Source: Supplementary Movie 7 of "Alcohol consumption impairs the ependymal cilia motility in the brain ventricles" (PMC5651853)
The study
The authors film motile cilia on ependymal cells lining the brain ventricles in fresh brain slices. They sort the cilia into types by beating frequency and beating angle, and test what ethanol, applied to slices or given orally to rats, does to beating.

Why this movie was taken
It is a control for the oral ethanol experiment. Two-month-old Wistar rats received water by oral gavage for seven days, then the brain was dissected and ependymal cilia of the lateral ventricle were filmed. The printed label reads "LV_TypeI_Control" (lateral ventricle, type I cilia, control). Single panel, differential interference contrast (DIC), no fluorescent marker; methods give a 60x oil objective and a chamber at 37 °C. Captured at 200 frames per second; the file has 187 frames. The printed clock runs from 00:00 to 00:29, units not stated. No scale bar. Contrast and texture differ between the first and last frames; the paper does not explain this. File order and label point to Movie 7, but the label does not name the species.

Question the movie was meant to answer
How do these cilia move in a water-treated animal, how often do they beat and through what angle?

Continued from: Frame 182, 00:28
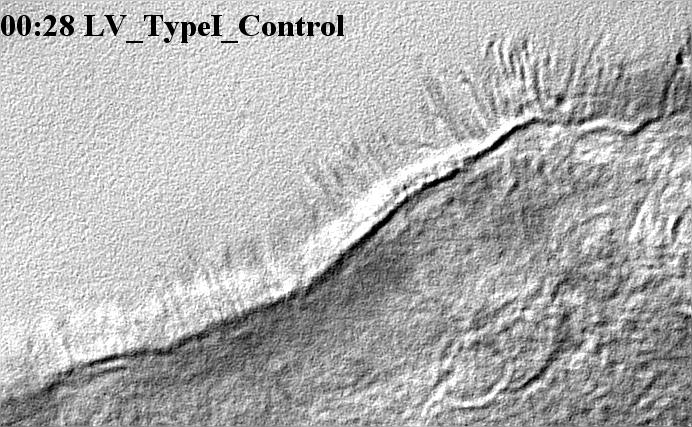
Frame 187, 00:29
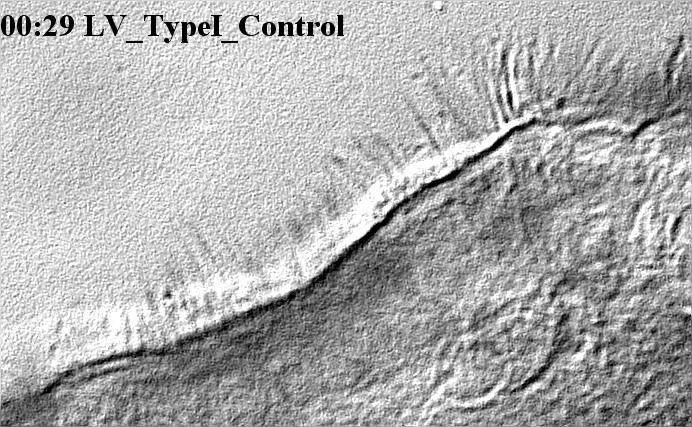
The crest cilia keep beating to the end of the clip, and with their cell border still they fold, partly rise, fold again, then spring into a tall fan of straight shafts leaning downslope, which becomes more upright and gently curved. The two folds are 10 ms apart if every frame was kept, yet no fold follows 10 ms later. This uneven spacing rules against a steady 25 Hz beat and can still fit about 75 Hz, if the cilia spend a quarter cycle or more folded. Dynein-driven bends probably grow from straight, to curved, to hooked, but the power stroke stays unidentified.

On the lower slope, distinct cilia alternate between further-down and higher stretches from one frame to the next, suggesting groups out of phase rather than a steady metachronal wave. A ringed cell appears for one frame without stopping them, and such one-frame bodies leave open that frames are more than 5 ms apart. These water-treated crest cilia thus beat steadily throughout, at 75 Hz if no frame was dropped and with their full angle unmeasured; comparison with ethanol needs a confirmed frame interval and single cilia traced through a cycle.

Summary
The ependymal cells anchor motile cilia at basal bodies and line the lateral ventricle. Dynein-driven sliding of axonemal doublets, known from other work, probably bends the cilia; coordinated beating is known to move cerebrospinal fluid. The first frame (00:00) shows cilia at many angles, and the next ones show that they are beating. The crest tuft then folds into a low, hooked bundle and rises into a tall fan every two to three frames, above a border that only shakes slightly with the whole image. Three beats fill eight frames, and this timing holds within about an eighth of a beat from start to finish, with no slip near 00:28. Cilia just downslope often extend as the crest folds, though their rhythm is less steady. The midslope tuft is different: it rises hooked, opens into long splayed shafts and sinks from view only once every 45–70 frames. No metachronal wave could be followed. Contrast changes make cilium visibility a poor measure of beat strength.

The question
The movie answers partly. The crest cilia beat continuously, at 75 Hz if successive frames are 5 ms apart; the rhythm remains after the shared image shake is removed. That would meet the authors' type I definition (at least 60 Hz) but is twice the 36 Hz reported for rat ependymal cilia at 37 °C (PMC3555703). The 5 ms spacing is doubtful. Bodies in the lumen can be followed from frame to frame in the authors' Movie 1, but here almost none reappears in the next frame. Frames may have been dropped, which would change the true rate, although such steady timing argues against very long gaps. Resolved upright shafts lean only about 15° to either side of one another; the folded part is too poorly resolved to give the full angle. The movie cannot show an ethanol effect.

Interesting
First, the midslope tuft turns over at only 3–4 cycles per second if frames are 5 ms apart, some twenty times slower than the crest. It may be a truly slow or failing group on an otherwise fast wall, or a fast group sampled almost once per beat. I am sure of the slow appearance, unsure of the cause. Filming at 500 frames per second or more with recorded time stamps would decide.

Second, stretches of wall repeat at different apparent rates (crest 75, just downslope about 72–80, lower slope about 87 Hz, all assuming 5 ms). Cells may set their own rates with only weak coupling through the fluid, which would explain why no lasting wave emerged despite opposite postures in neighbours (00:08, 00:13). I am moderately confident. Cell-by-cell phase maps and raised medium viscosity would test it.

Third, rounded and ringed bodies, some possibly blood cells, appear for a single frame. Beside rat ependymal cilia elsewhere the medium moved at about 20 µm per second (PMC10442439), far too slow to clear them in 5 ms. Missing frames or fast bath flow are the likelier explanations; confidence is moderate. Beads tracked with perfusion stopped and frame times logged would separate them.

